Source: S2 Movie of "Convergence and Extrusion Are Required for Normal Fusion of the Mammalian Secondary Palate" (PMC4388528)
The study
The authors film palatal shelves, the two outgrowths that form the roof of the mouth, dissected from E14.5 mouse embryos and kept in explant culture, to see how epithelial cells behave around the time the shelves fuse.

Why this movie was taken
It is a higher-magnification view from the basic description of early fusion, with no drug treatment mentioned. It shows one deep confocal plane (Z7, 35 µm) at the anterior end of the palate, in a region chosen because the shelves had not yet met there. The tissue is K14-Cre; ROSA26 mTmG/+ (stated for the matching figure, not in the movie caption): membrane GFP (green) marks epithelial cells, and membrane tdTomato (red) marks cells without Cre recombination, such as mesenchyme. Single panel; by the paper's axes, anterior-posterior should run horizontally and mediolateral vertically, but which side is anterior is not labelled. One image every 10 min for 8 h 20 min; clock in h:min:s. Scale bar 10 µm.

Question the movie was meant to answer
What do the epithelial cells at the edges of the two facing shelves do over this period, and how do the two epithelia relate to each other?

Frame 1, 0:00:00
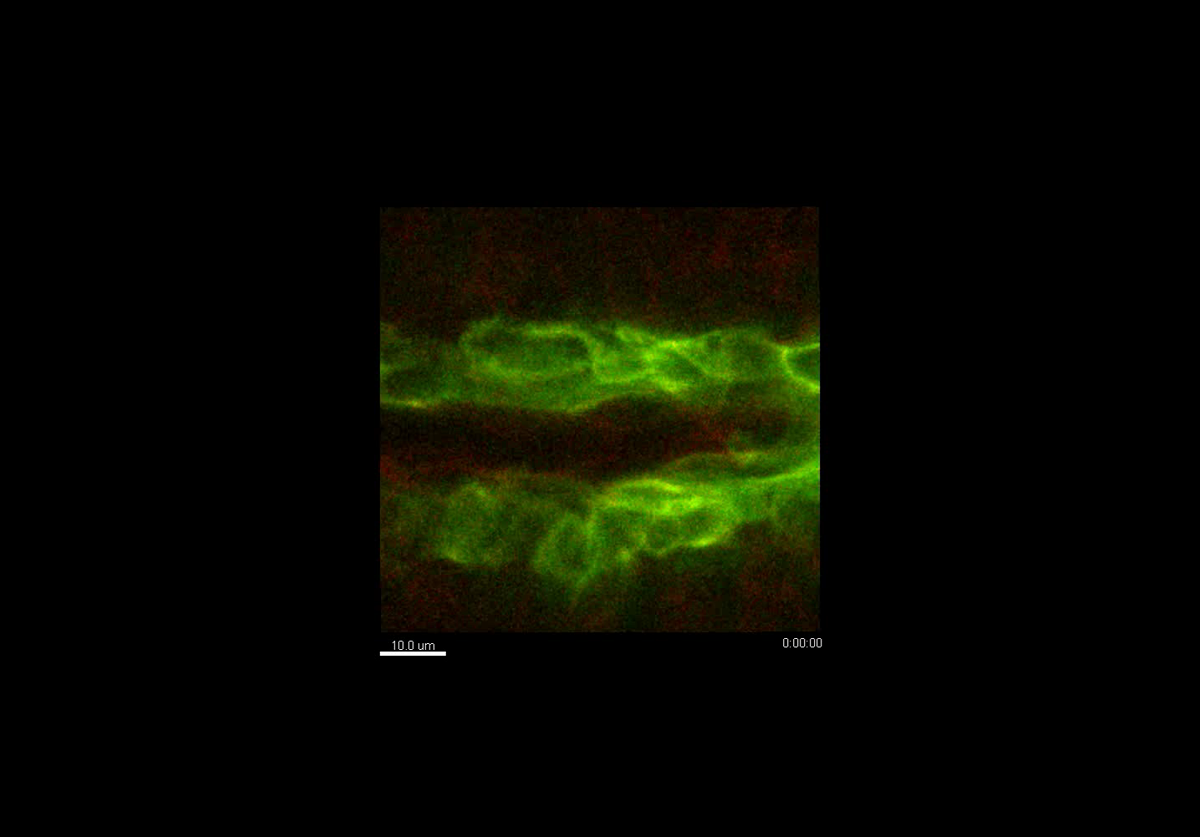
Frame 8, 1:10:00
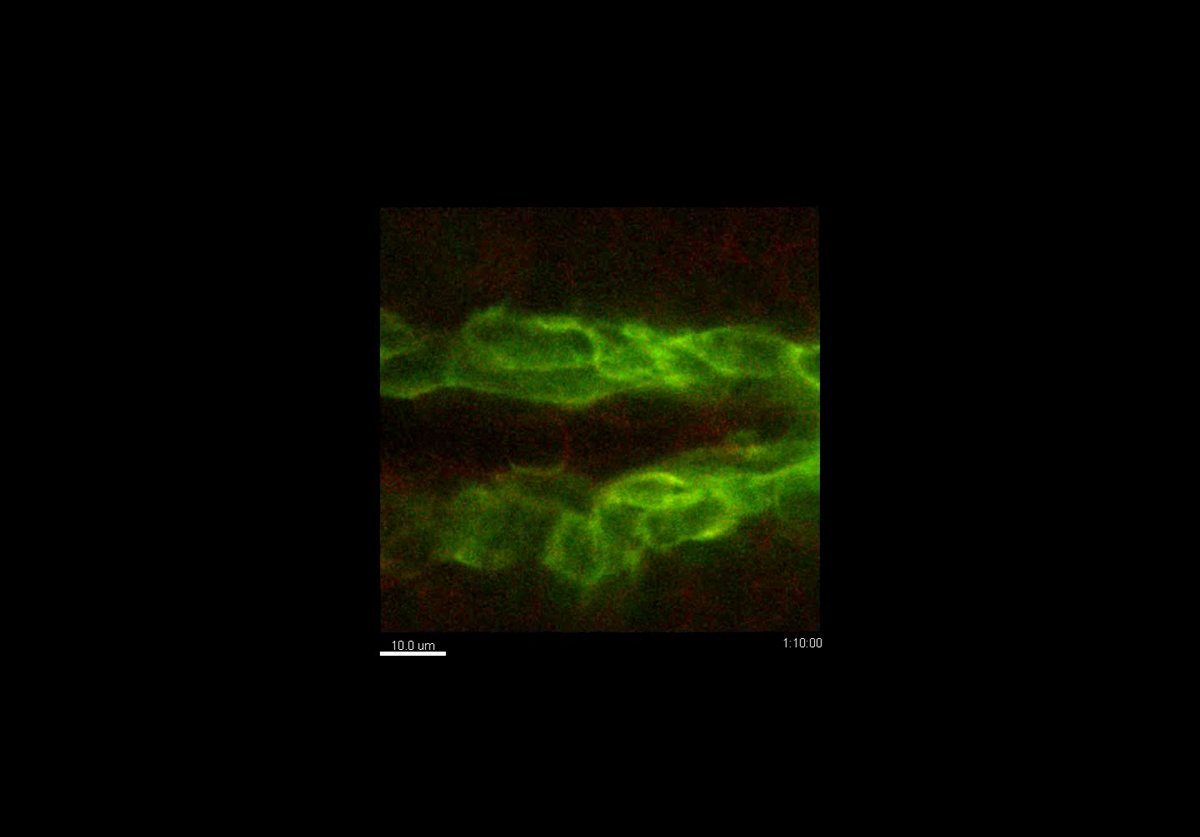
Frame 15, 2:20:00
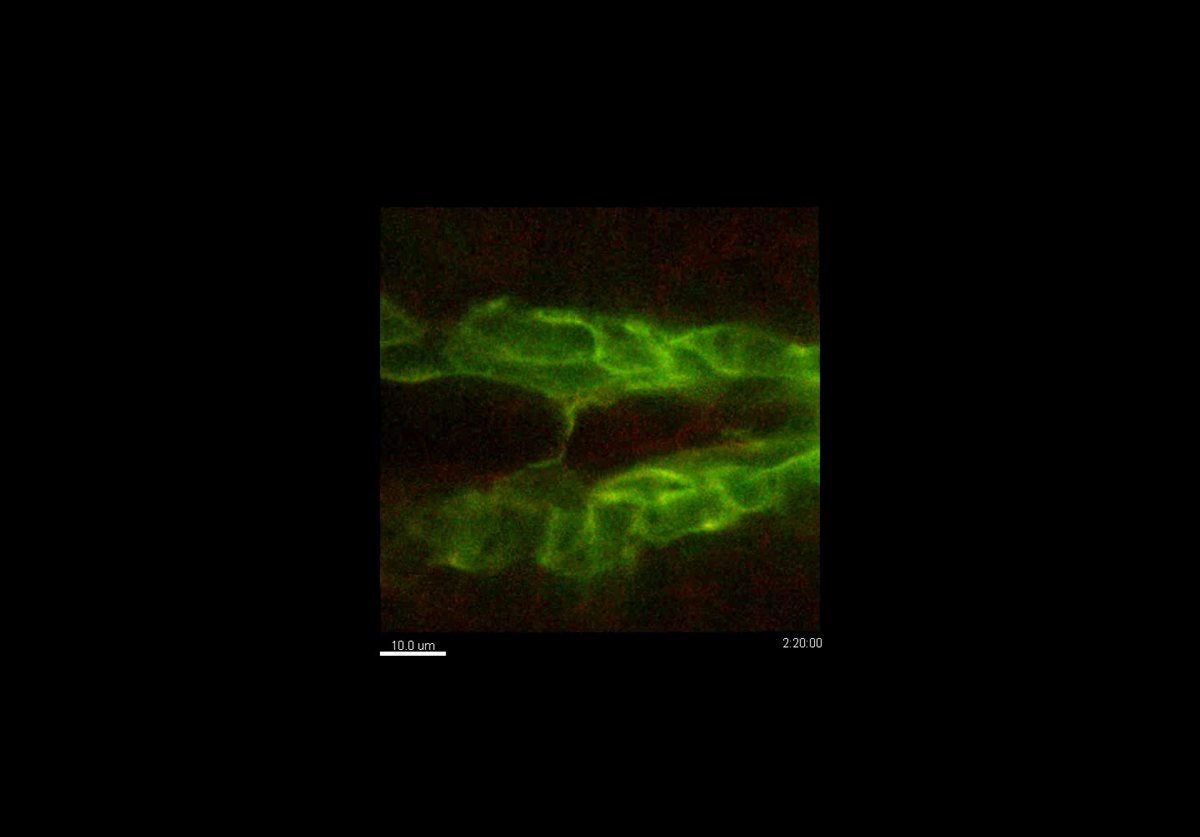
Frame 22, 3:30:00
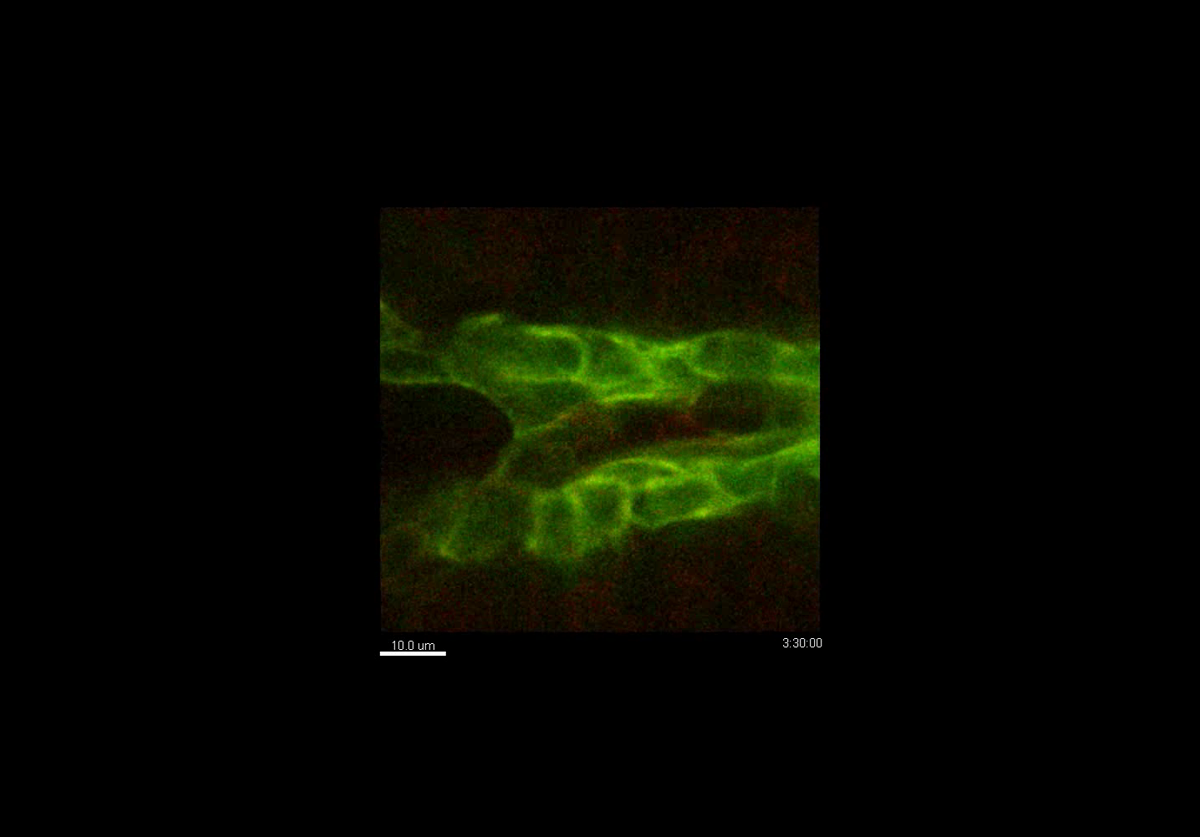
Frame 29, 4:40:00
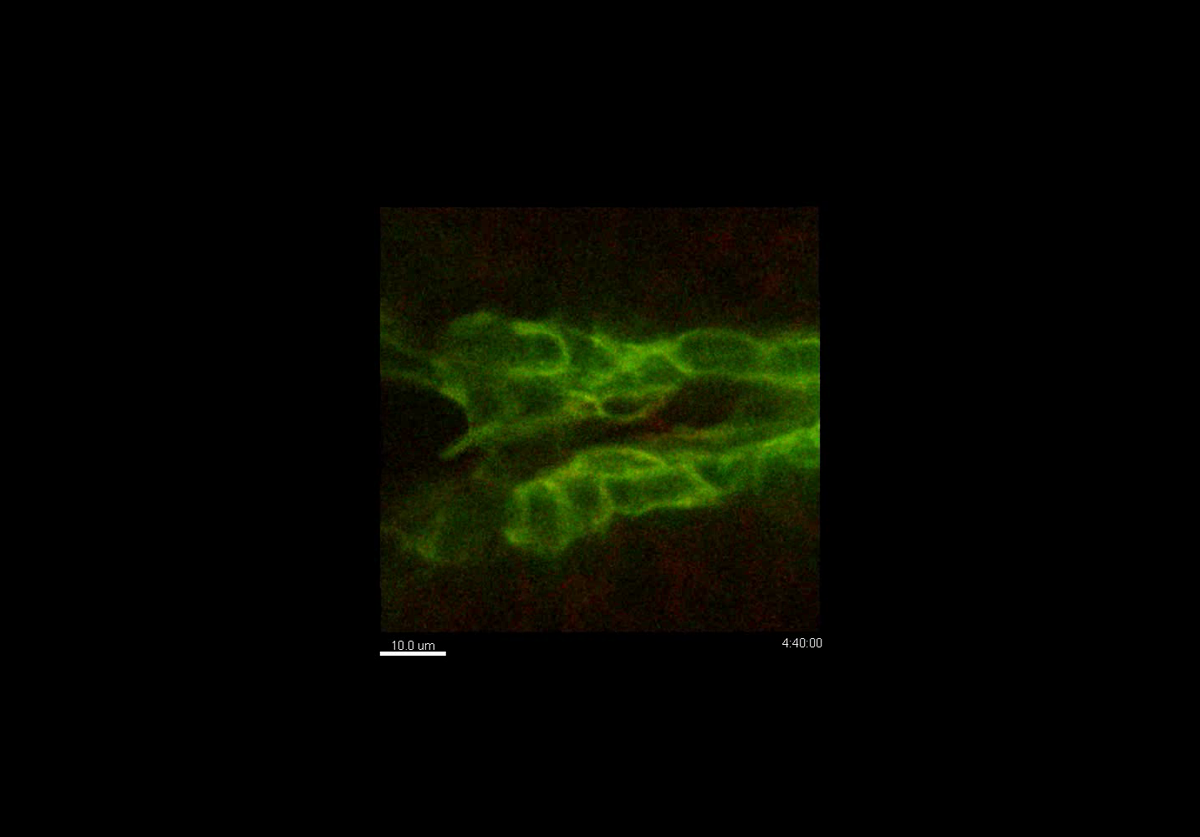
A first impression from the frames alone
The shelves start to approach only once the bridge exists, as though local contact pulls them. Frames: cell bodies keep their spacing for the first 2 h 20 min. As the bridge thickens into a broad contact (2:20-3:30), earlier measurements in the notes give about 4 µm of approach, then little more. The epithelial surface is drawn to a peak at the bridge root and the open gap takes a smooth concave edge. Inference: the bridge may carry contractile tension. Coincidence with whole-shelf movement is the main alternative.

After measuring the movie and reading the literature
Palate shelves jump together once a bridge forms
In one cultured mouse palate, the two halves began moving together in the first 10 minutes after a cell bridge between them was complete, moving most near the bridge, but no force was measured and this happened once.

This is one bridge in one explant, and the test that would settle cause, cutting it, was not possible.

The first reader saw the palatal shelves begin to approach only when a bridge formed, and suggested that the bridge pulls them. The timing is real and sharper than described. The green strand is partial at frame 14 and complete at frame 15. In the next 10 minutes the shelves move 1.5 µm closer beside it, then by smaller steps. The upper shelf reverses and the lower speeds up, so this is not drift. Tracked cells come about 4 µm closer by frame 22 and stop by about frame 31.

The same explant was filmed 25 µm shallower in S1. Shared jitter aligns the two movies to the frame, and the step falls in the same interval. It is smaller there, strongest at 30-49 µm along the shelf, weaker on both sides and absent on the fused side. Registration from frames before the turn places the bridge at about 41-43 µm. Order, place and depth thus favour a local pull, which I put at about 50%.

Several results go against it. The change in rate is flat from the bridge to the left edge, because the left had been opening. Mesenchyme moves almost as much as epithelium, so a block of shelf moves. Slow closing to the right had begun earlier. A thin red arc spanned the gap for over an hour without any step; whether it is an unrecombined cell, a bleb or a process is unknown. With ROCK inhibited, another explant's shelves approached about 17-21 µm with no lasting bridge visible in that plane, although that period includes early settling. Shelves can therefore approach without a visible bridge. Whole-shelf movement or closure spreading from the fused side remains at about 35%. A sudden focus shift is unlikely, since the fused side shows no step, but slow focal drift is not excluded.

What is seen is a timed, graded inward step after one junction is completed. Tension, myosin and causality are untested.

The paper reports the protrusion, junction and bridges, with a buttoning model; its text, Fig 1 and S1 Fig do not report this step. In the mouse lip, actomyosin at the fusion site is already proposed to pull prominences together. This is a well-timed single case of a known idea. S6 and S8 offered no isolated bridge, so there are no independent repeats. Ablation, or tracking every plane of the original stack, would decide.

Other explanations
1) Whole-shelf movement, or closure advancing from the fused right side, produces both the step and the broad contact (about 35%). For: block motion; plateau of change to the left; slow earlier closing on the right; S5 approach. Against: the step follows the completed strand and decays at once; closing is less at the free left end than near the bridge, unlike a hinge.
2) A bridge or contact in an unseen plane (about 10%). For: only two planes are available and other bridges existed at S1 time 0. Against: the step matches this bridge in time, place and depth.
3) A sudden focus or explant shift (about 5%). For: the step begins within one 10 min interval. Against: tracked cells keep high correlation, mesenchyme moves, the fused side shows no step, and mirror-time frames are not consistently alike (done around S1 frame 45). Slow z drift is not excluded.
4) In-plane drift, bleaching, spliced frames: rejected.

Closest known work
Nearest opened: PMC12614168 (passages): mouse upper lip, where actin cables anchored at the fusion site appear to pull prominences together and blocking actomyosin stops fusion. Same idea; differs in organ, and I saw no single-bridge timing. PMC4388528 (source, opened): same bridge, no shelf-separation trace. PMC9188751 (passages): later seam removal by migration, no bridge pulling in those passages. PMC7008250, PMC8126771, PMC4846376: search openings only, not opened; neural tube zippering, purse string, protrusions. Left as new: the timed step in palate shelf motion after one bridge is completed.

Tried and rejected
Appearance registration of S2 into S1: no reliable maximum. Far-left outer edge (x=5 µm) too noisy. Two-line fits placed the break at S2 13.5-14.5 and S1 42.5-44, before the green strand is complete; frame-by-frame steps show the jump at 15-16 and 44-45, and the fits are pulled early by gradual slowing. My first S1 offset (+30) was replaced by +29. Late outer-edge closing partly reflects epithelial thinning, so cell tracking was used for the plateau. S8 tracking failed (correlation down to 0.43) and was not used. S5 scale bar was not measured automatically; 20 µm = 85 px was assumed, so its distances are approximate, and it includes early settling. Lowest S1 row in a check overlaps the static border and was ignored. Mirror-time focus test was mixed, with no clear reversal.

